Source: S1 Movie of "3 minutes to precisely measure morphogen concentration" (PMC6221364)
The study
The authors film transcription live in early syncytial Drosophila embryos, using reporters of hunchback (hb), a major target of the Bicoid gradient, and ask what controls where and when the reporters are active.

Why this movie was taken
To test how the maternal dose of the transcription factor Zelda affects the original hb-MS2 reporter (about 750 bp of the hb promoter region driving 24 MS2 loops). Two recordings are in one file, apparently shown one after the other and named at top left: "Zelda Hetero" (embryo from a zld294 heterozygous mother) and "Zelda GLC" (zld294 germline clone embryo, no maternal Zelda). Green: MCP-GFP, which binds nascent MS2 RNA, so a bright spot in a nucleus marks a transcribing reporter locus. Red: Nup-RFP, nuclear envelope. Anterior is left; the field covers about -25% to 25% of embryo length around the middle. About 25°C, confocal. Scale bar 10 µm. Clock at top right, probably h:min:s and probably restarting for the second recording; frame interval not stated.

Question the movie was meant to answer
Where along the anteroposterior axis, and when, do reporter transcription spots appear in each of the two genotypes?

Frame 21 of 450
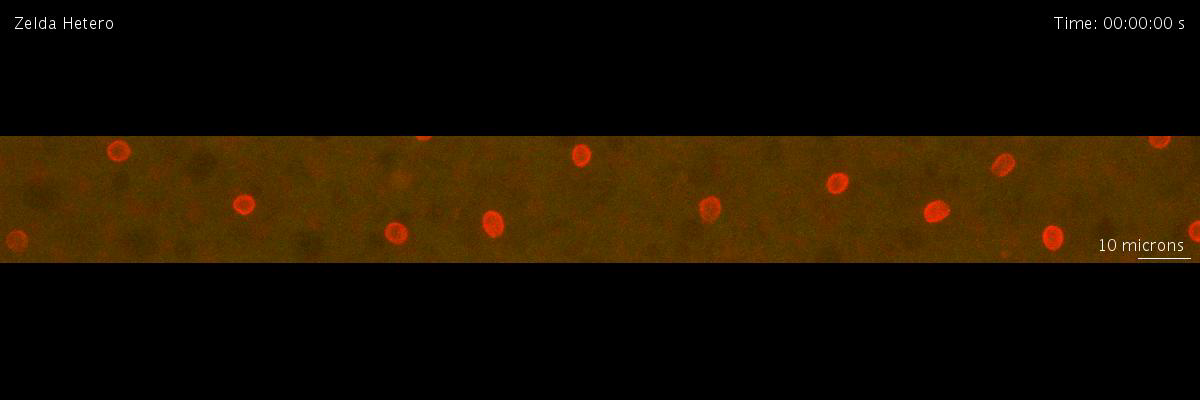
The embryo is a syncytium: its nuclei share one cytoplasm and divide in near synchrony just under the surface. Bicoid, made from anterior maternal mRNA, forms a concentration gradient falling toward the posterior, and nuclei read it by switching on hb anteriorly. Each interphase lasts only minutes and mitosis halts transcription, so the hb promoter must be reactivated every cycle. In other work, Zelda, a maternal pioneer factor, opens chromatin at early enhancers and helps Bicoid bind where it is scarce. The experiment asks whether halving, then removing, maternal Zelda changes where and how quickly the reporter fires.

This first embryo, from the zld294 heterozygous mother, is at an early blastoderm stage. About a dozen nuclei, roughly 4 µm across and often some 20 µm apart, occupy the strip, a density that suggests cycle 10 or 11. Nup-RFP outlines closed envelopes, so these nuclei are not in open mitosis; their small size probably means they have recently re-formed and are still importing protein. MCP-GFP is diffuse in the cytoplasm, with no distinct spot in any nucleus, anterior or posterior. No reporter transcription is detectable yet, although nascent RNA carrying too few MS2 loops would also be missed.

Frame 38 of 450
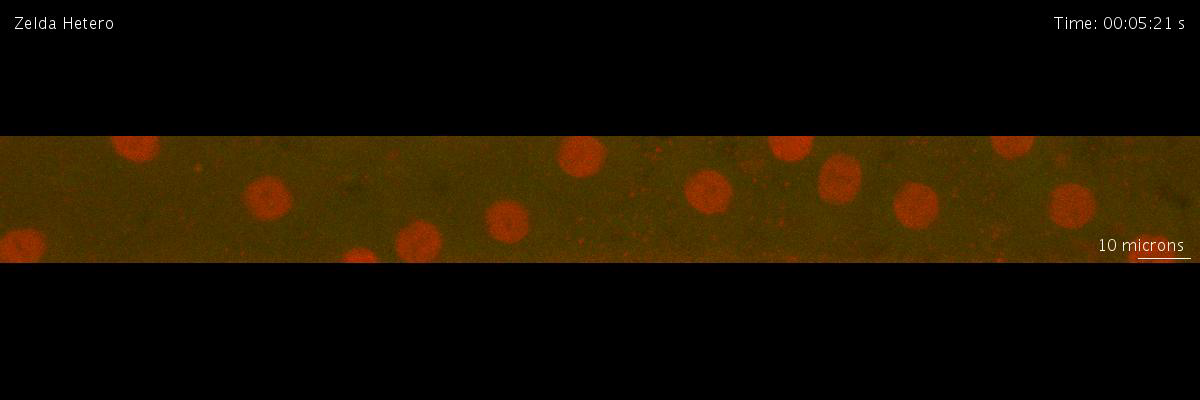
The nuclei ran through one short interphase and are now entering mitosis nearly together, and at its very end two anterior nuclei briefly switched on the reporter. They swelled fastest in the first two minutes, from about 4.5 to 8 µm across, then slowed toward 9–10 µm. This supports the earlier idea that they had just re-formed and were importing protein through new pores while their chromatin decondensed and replicated.

By 4:24 the Nup-RFP rims were fading, slightly ahead at the anterior end, and by 5:21 the label is spread diffusely through each nuclear region. Nuclear pores are therefore probably coming apart as Cdk1 activity rises, ending the brief transcription window. Nup-RFP specks in the cytoplasm, perhaps annulate lamellae (stacked membranes carrying spare pores), also became sparser near the end.

Faint MCP-GFP spots appeared at 4:24 in two nuclei roughly a quarter to a third of the way along the strip and were gone by 5:21. Bicoid can therefore already start transcription here, but with only about five minutes between envelope re-formation and breakdown most loci may not build enough nascent RNA to detect. The silence of the rest says little yet about Zelda dose.

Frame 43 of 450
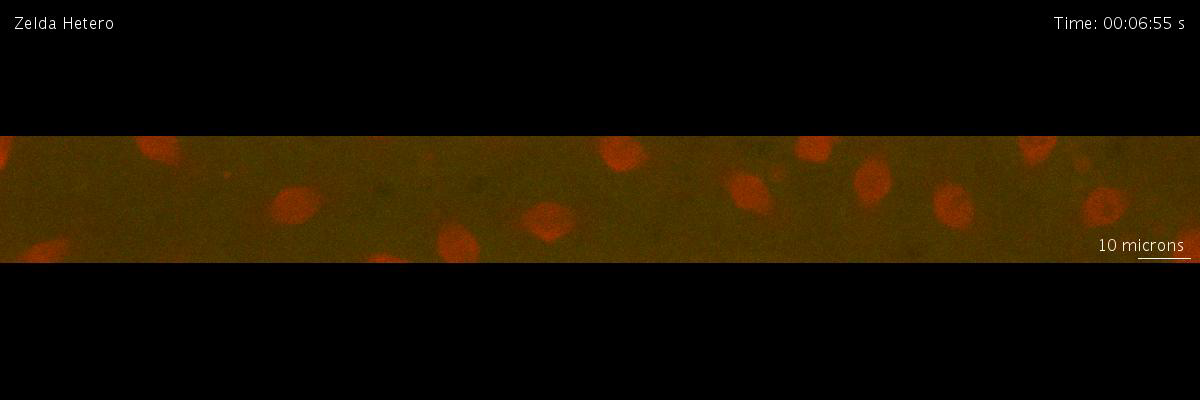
The nuclei are now building spindles together, probably passing through prometaphase into metaphase. Between 5:21 and 6:55 each round Nup-RFP region tapers toward two poles and its edges blur, becoming a lens about 9–10 µm long in the clearest cases. Released nucleoporins apparently linger around the spindle while spreading into the cytoplasm. In other work, Drosophila mitosis is semi-closed, with remnant membranes wrapping the spindle and slowing that escape. The lenses point in different directions, and none has split, so chromosome separation is not yet evident.

The scattered cytoplasmic Nup-RFP specks are mostly lost by 5:40. This fits annulate lamellae dissolving under the same mitotic kinases, although a small focus shift could contribute.

All the spindles also moved 5–8 µm toward the posterior, slowing by 6:55, probably with a shared cytoplasmic flow, although whole-embryo drift would look the same. MCP-GFP shows no spots, as expected with transcription shut down in mitosis.

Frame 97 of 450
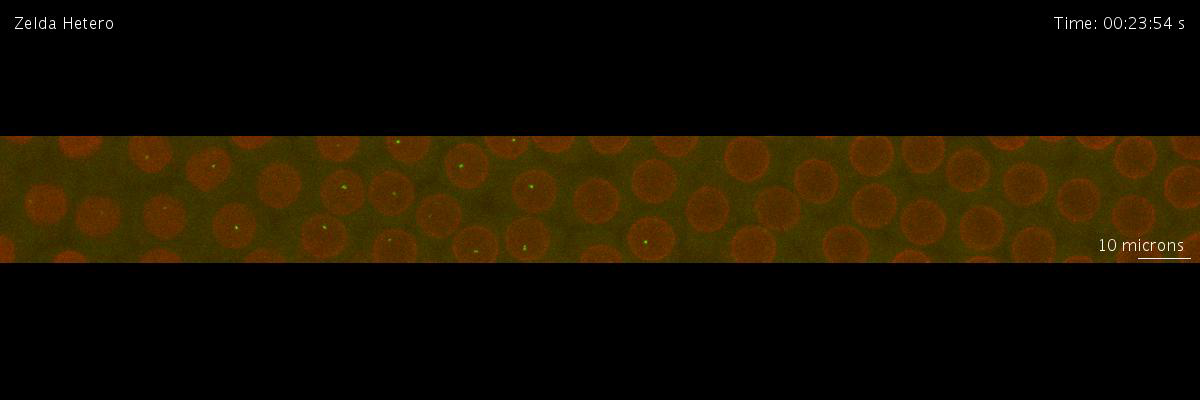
The hb reporter has switched on in two successive interphases, mainly in the anterior half, each time reset by mitosis. The syncytium completed two divisions, roughly doubling nuclear density each time, so this is probably cycle 12 or 13. In the first interphase, envelopes had re-formed by 8:29 and the nuclei stayed silent until about 11:20–11:40. Up to nine nuclei then had MCP-GFP spots, several of them bright, with the later ones nearer mid-embryo and one weak spot well inside the posterior half. All were gone by 14:28, as the Nup-RFP rims dissolved.

The next envelopes re-formed around 17:00, and the first spots came at 20:07. By 22:57 about 18 nuclei were transcribing, with brighter spots, consistent with polymerases accumulating on active loci. Activity reaches just past mid-embryo. Beyond that only one nucleus fired briefly, despite similar size and intact envelopes, so nuclear maturation alone does not explain the pattern; a Bicoid threshold probably does, blurred by rare stray firing. Some nuclei inside the active domain lack a clear spot, probably from stochastic firing. Reactivation little more than three minutes after envelopes re-form shows that half-dose maternal Zelda still permits fast firing; the germline clone must show whether it is required.

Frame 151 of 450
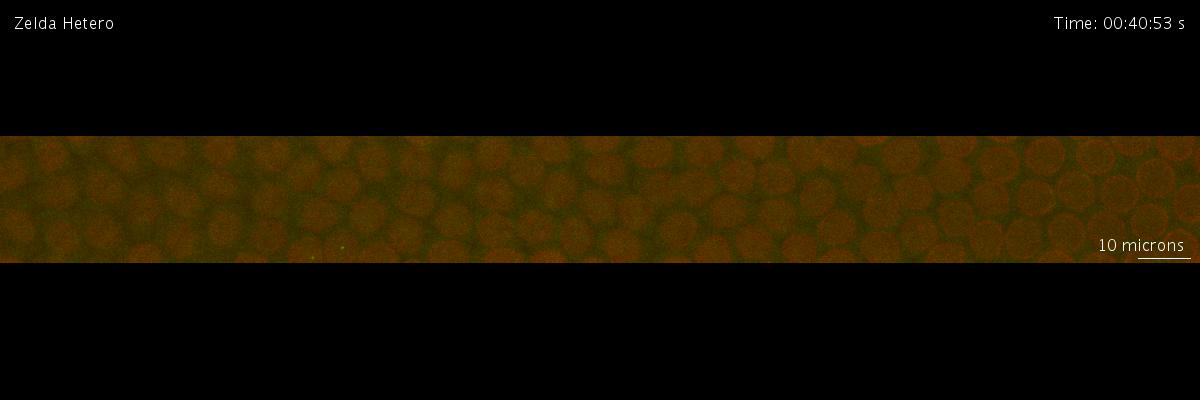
The embryo completed another division and switched the reporter on in nearly every anterior nucleus before shutting it off for the next mitosis. At 26:44 Nup-RFP is already concentrated in paired patches at the anterior end, probably re-forming daughter nuclei, while the rest are still diffuse, and posterior daughters re-formed about a minute later. The division therefore probably runs as a wave from the anterior, as Cdk1 activity spreads through the shared cytoplasm.

The daughters were silent at 29:34; MCP-GFP spots began at 30:30 in the most anterior nuclei and reached just past mid-embryo by about 32:00. They stopped there, apart from one weak spot farther back, through the rest of a longer interphase. Extra time thus mainly fills in the anterior domain, supporting a Bicoid limit on position.

From about 36:20, softer and dimmer MCP-GFP foci appear in posterior nuclei, and they are gone by about 40:15. They are broader than reporter spots and ignore the Bicoid gradient, so they are probably nuclear bodies; in other work nucleoli first form in cycle 13, about eight minutes into interphase, and dissolve at mitosis (PMC10571612).

By 40:53 anterior rims have dissolved and almost all spots are gone, while posterior rims persist. An interphase of about 13 minutes suggests cycle 13, making the previous one cycle 12.

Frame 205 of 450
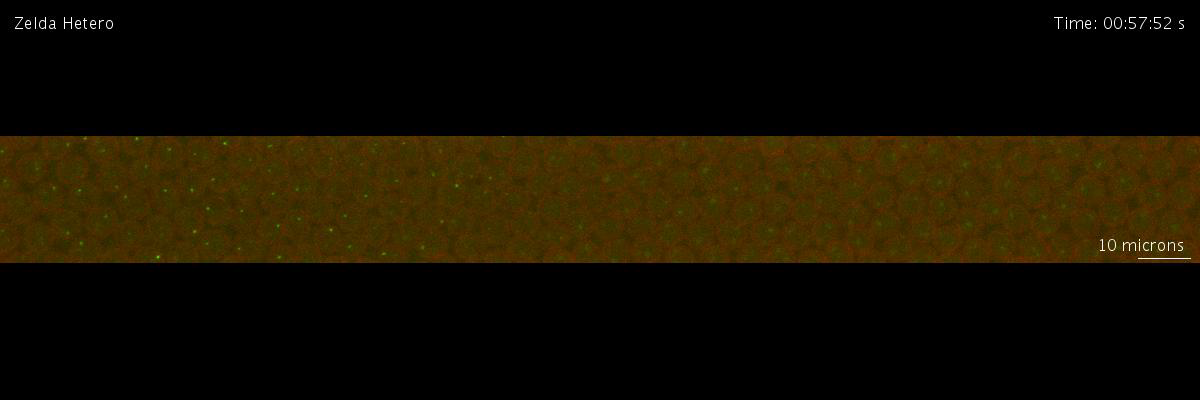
The embryo completed another division and entered a long interphase, very probably cycle 14. The mitotic wave again ran from the anterior: small rimmed nuclei had re-formed there by 43:43 while the rest were still dividing, and at 46:33 the most posterior daughters remained the smallest and strongest in Nup-RFP.

The reporter was silent at 46:33. The first MCP-GFP spots came at 47:10 at the anterior end, and by 50:00 most anterior nuclei were firing, up to about mid-embryo. Bicoid-dependent firing thus resumed between three and four minutes after envelopes re-formed. The active domain then shrank without any mitosis. Spots near the boundary faded from about 54:00, pulling the bright limit back to roughly 40% of the strip by 57:33, and anterior spots fell to about two-thirds of their peak brightness. Promoters are therefore probably initiating less often, perhaps as Bicoid input weakens. Diffuse MCP-GFP stayed nearly constant, so bleaching is an unlikely cause, though focus loss could contribute.

From about 54:40 posterior nuclei show a central haze and soft foci, again without regard to the Bicoid gradient. As in cycle 13 they are probably nuclear bodies rather than reporter activity.

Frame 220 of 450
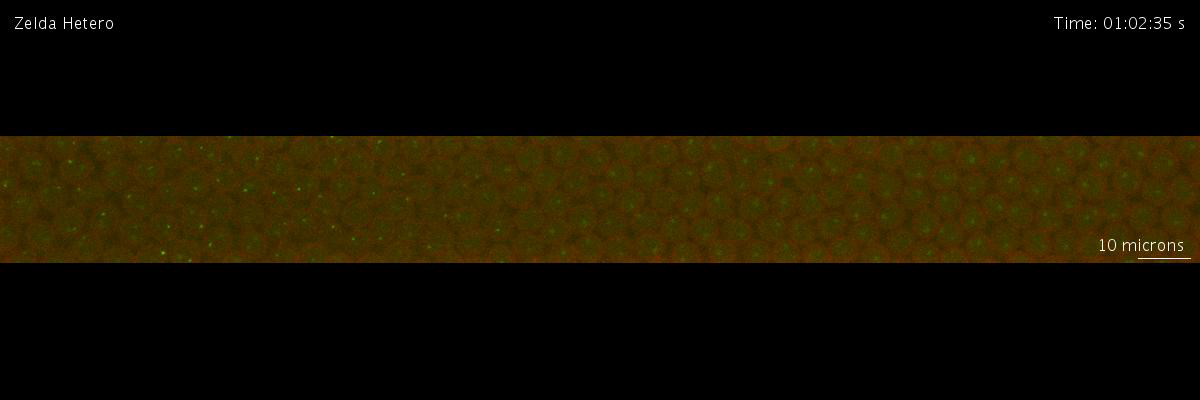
The embryo is holding its nuclei in interphase, now about 19 minutes after the anterior envelopes re-formed, and no mitosis is in sight. That far outlasts every earlier interphase here and strengthens the cycle 14 assignment, when Cdk1 activity is known to be held down. Anterior hb loci are still transcribing: compact MCP-GFP spots persist, now only slightly more than half as bright as at their peak, and they still thin out before mid-embryo. The decline is therefore a partial, gradual reduction rather than the abrupt loss seen at mitosis.

Posterior nuclei change more. Their soft foci become clearer, typically one per nucleus and about 0.8 µm across at half height, against 0.5 µm for the anterior reporter spots, and in the mid-embryo close-up several persist for two minutes. Because they are broader and dimmer and appear in nearly every nucleus regardless of Bicoid level, reporter transcription is unlikely. MCP-GFP probably collects in a nuclear body, most plausibly a nucleolus: in other work these form in cycles 13 and 14 and keep growing through the long cycle 14 interphase (PMC10571612). Without a nucleolar marker this remains a guess. The hb domain should not be counted as expanding.

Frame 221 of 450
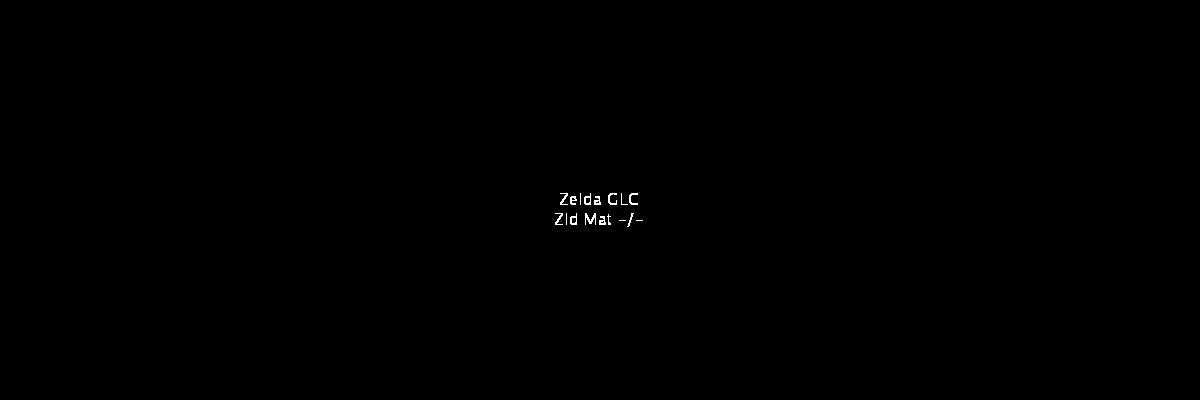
The first embryo's record ends here, at 1:02:35 with anterior hb loci still transcribing in cycle 14, and a title card introduces a different embryo with no maternal Zelda. The blank field is therefore not a loss of transcription, and nothing carries over from one embryo to the next.

The half-dose embryo leaves a benchmark: the reporter fires three to four minutes after envelopes re-form, fills most anterior nuclei by cycle 13, and stops just past mid-embryo apart from rare stray spots. If Zelda mainly opens hb chromatin or helps Bicoid bind, its absence should delay firing, leave more anterior nuclei silent, or pull the boundary toward the anterior, where Bicoid is higher. If Bicoid alone suffices, the pattern should survive. Any paternal zld copy would probably act too late to rescue the early cycles. Cycles must be matched by nuclear density, since the clocks may start at different stages, and one embryo per genotype cannot separate small effects from natural variation.

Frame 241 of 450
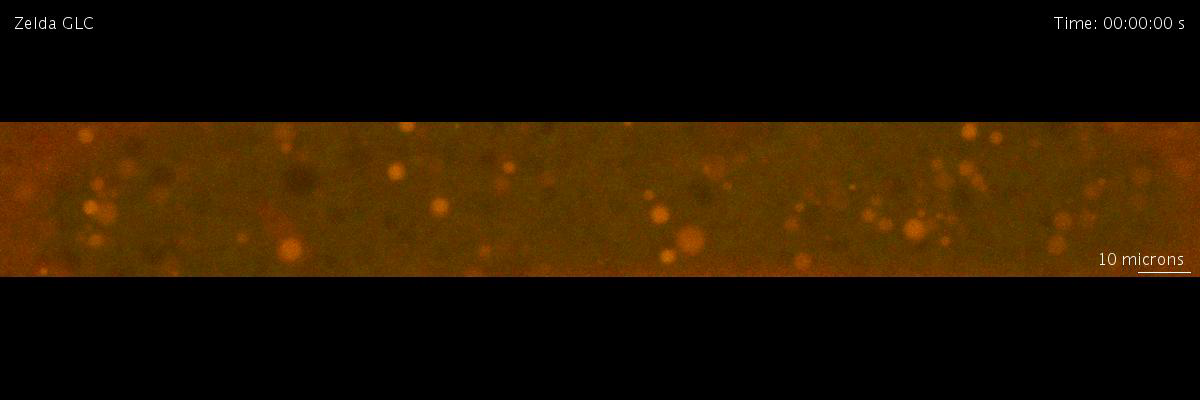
The zld germline clone embryo begins its record with no recognisable nuclei in the imaged layer, so the reporter cannot yet be scored. The round bodies scattered through the cytoplasm are probably yolk granules rather than nuclei: they range from about 1 to 5 µm, are filled instead of rimmed by Nup-RFP, cluster irregularly, and glow in both channels, as autofluorescent yolk would. Darker round gaps may be other yolk or lipid bodies that exclude MCP-GFP.

Either the nuclei have not yet reached the cortex, which would put this embryo before about cycle 10, or they are in mitosis or outside the focal plane. One still image cannot separate these. A few diffuse Nup-RFP patches, strongest toward the two ends of the strip, are too vague to call spindles.

The absence of MCP-GFP spots therefore says nothing about Zelda yet. Since the first embryo's clock started with nuclei already visible, the two clocks probably do not mark the same stage.

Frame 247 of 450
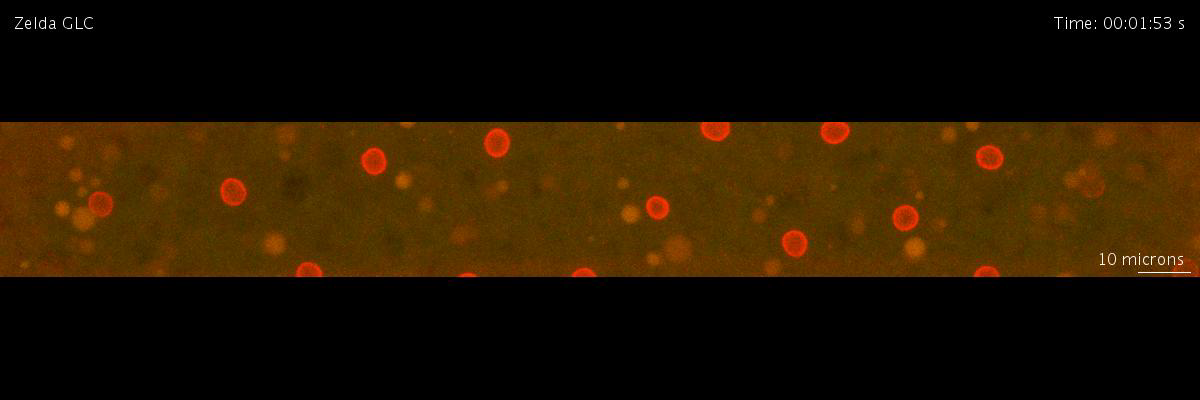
The germline clone embryo is finishing a division and rebuilding its nuclei at the cortex, so loss of maternal Zelda has not stopped the early cycle. One faint, elongated Nup-RFP patch in the anterior half gave way to two by 0:38, about 14 µm apart along its axis and still separating afterwards, probably sister nuclei leaving one spindle. It was therefore probably mitotic material, which the last note called too vague to interpret.

Anterior nuclei appeared first as filled patches, posterior ones about 20 s later, and by 1:53 most are rimmed and about 5 µm across. Pore reassembly and protein import explain this well, although nuclei rising into focus could add to it. The yolk-like bodies never gained rims, supporting their identity.

Nuclear density is close to the first embryo's start, suggesting the same cycle, with this clock roughly a minute and a half behind. MCP-GFP shows no spots, but the half-dose embryo was also silent at this stage.

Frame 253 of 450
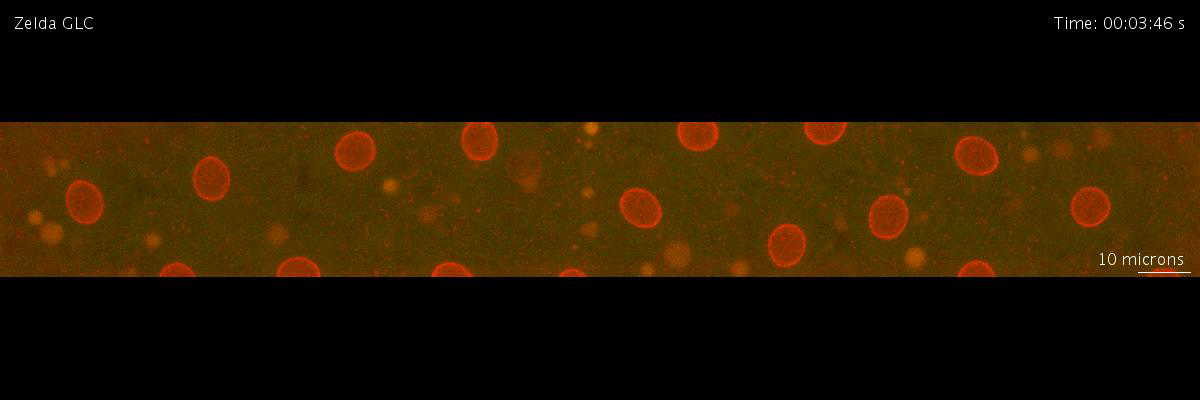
The germline clone embryo's nuclei are in interphase, importing protein and probably replicating DNA. Most expand from about 5 to 8 µm across; in the close-up pair, growth is fastest between 1:53 and 2:31, then slows. The half-dose nuclei followed a similar course, so this early expansion needs no maternal Zelda. The Nup-RFP rims dim as they enlarge, consistent with existing pores spreading over more membrane. Fine Nup-RFP specks become more evident in the cytoplasm, perhaps annulate lamellae re-forming.

Two nuclei, one near the posterior end and one anterior, sharpen later than the rest, probably by rising into the focal plane. Many nuclei also shift 3–4 µm toward the anterior while several yolk bodies barely follow, suggesting flow in the nuclear layer rather than whole-embryo drift.

No distinct MCP-GFP spot appears at any position. The half-dose embryo was also silent at the matching stage, so this does not yet reveal a Zelda requirement.

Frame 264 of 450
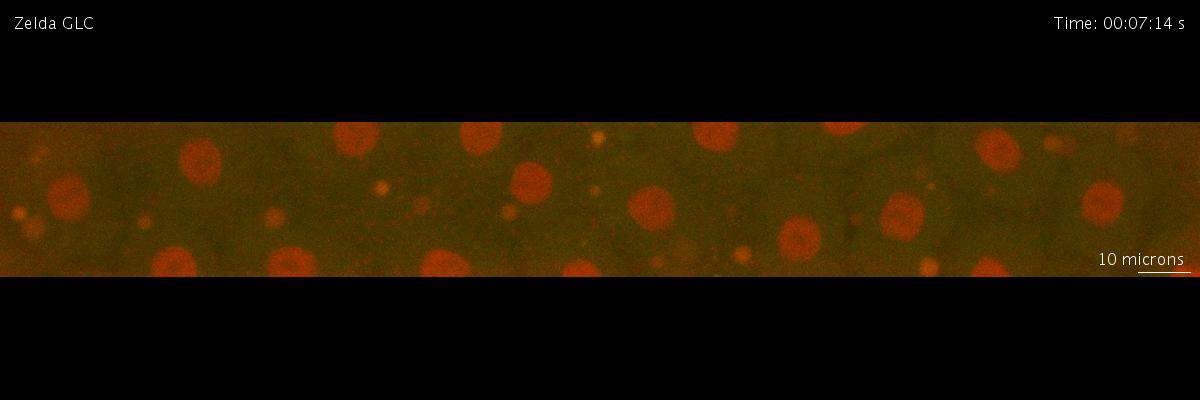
The germline clone nuclei have finished a short interphase and are entering mitosis nearly together, without visibly switching on the reporter. They kept swelling slowly, from about 8 to 9 µm, until the Nup-RFP rims faded around 5:40–5:59, slightly ahead at the anterior end. By 6:36 the rims are gone and the label fills each nuclear region, so pores are probably disassembling as Cdk1 activity rises. By 7:14 these regions have contracted slightly but stay rounded, so spindle shape is not yet evident.

Cytoplasmic Nup-RFP specks are largely lost by then, while yolk bodies remain visible, which favours annulate lamellae dissolving over a focus shift. The anterior nucleus that sharpened only at 4:24 loses its rim with the others, supporting late arrival in focus rather than a delayed cycle.

Interphase lasted about five minutes, as in the half-dose embryo, so this cycle's timing appears not to need maternal Zelda. No MCP-GFP spot appeared, whereas two anterior half-dose nuclei fired faintly just as their rims faded. Such rare, brief firing makes the difference uninformative, leaving the reporter comparison to later cycles.

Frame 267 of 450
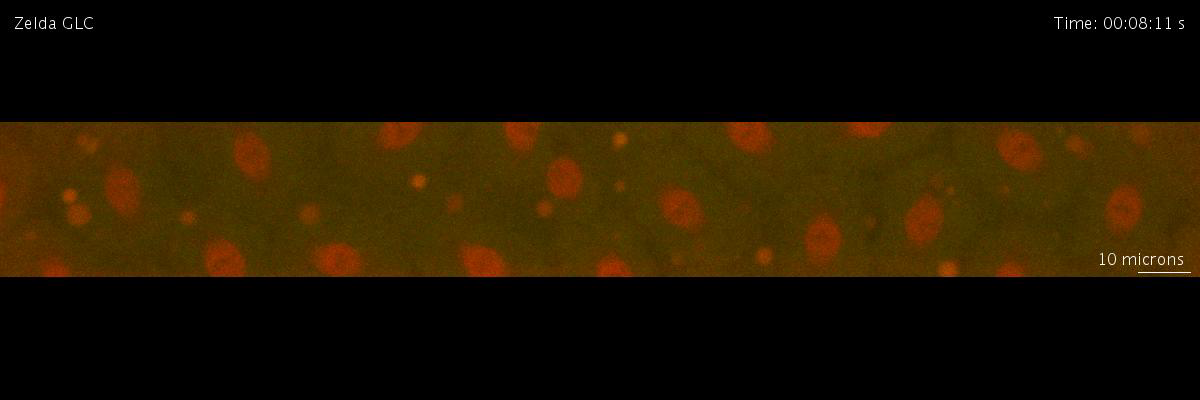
The zld germline clone nuclei are now building spindles and are probably in prometaphase or metaphase. Between 7:14 and 8:11 the rounded Nup-RFP regions narrow into ovals with tapering ends, about 6–7 by 9 µm, pointing in different directions. None has split. Several keep a darker centre, perhaps condensed chromosomes excluding nucleoporins. The half-dose nuclei also went from fading rims to lens shapes in about two and a half minutes, so spindle assembly shows no obvious need for maternal Zelda.

The whole layer also flows toward the posterior, reversing its interphase shift. Nuclei move about 10 µm at the anterior end but only 4 µm at the posterior, and nearby yolk bodies follow, often slightly behind. That gradient compresses the layer along the axis, so rigid embryo drift cannot explain it. Cortical or cytoplasmic contraction tied to the cell cycle is a likely driver.

MCP-GFP still shows no spots, as expected in mitosis.

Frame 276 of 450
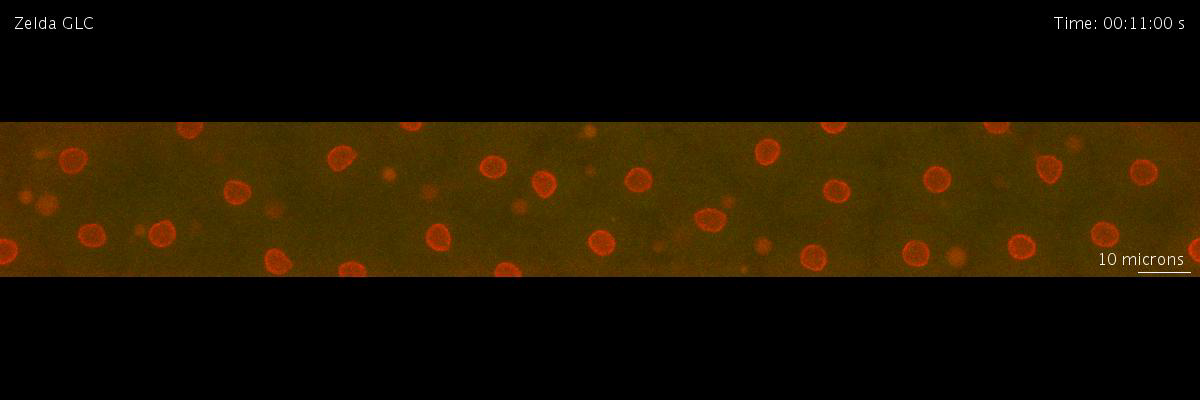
The zld germline clone nuclei have divided and rebuilt their envelopes, all within about two minutes. The Nup-RFP ovals dim as nucleoporins keep dispersing, then stretch to roughly 12 µm by 9:26, probably marking anaphase. By 10:04 sister masses lie at opposite ends of faint Nup-RFP trails, probably remnant spindle membrane. By 10:42 they are rimmed nuclei about 5 µm across. Pores therefore reassemble quickly as Cdk1 activity falls, with no obvious anterior-to-posterior delay. Nuclear number has roughly doubled, so division needs no maternal Zelda.

The layer also relaxes: anterior yolk bodies return 7–8 µm toward the anterior, mostly after 10:04, while posterior ones barely move. This reverses the earlier compression and supports a contraction cycle coupled to mitosis.

MCP-GFP shows no spots, as expected in newborn nuclei. Counting back from the half-dose embryo's cycle 14, this is probably cycle 11, when a few of its anterior nuclei fired, so the coming minutes offer the first informative comparison.

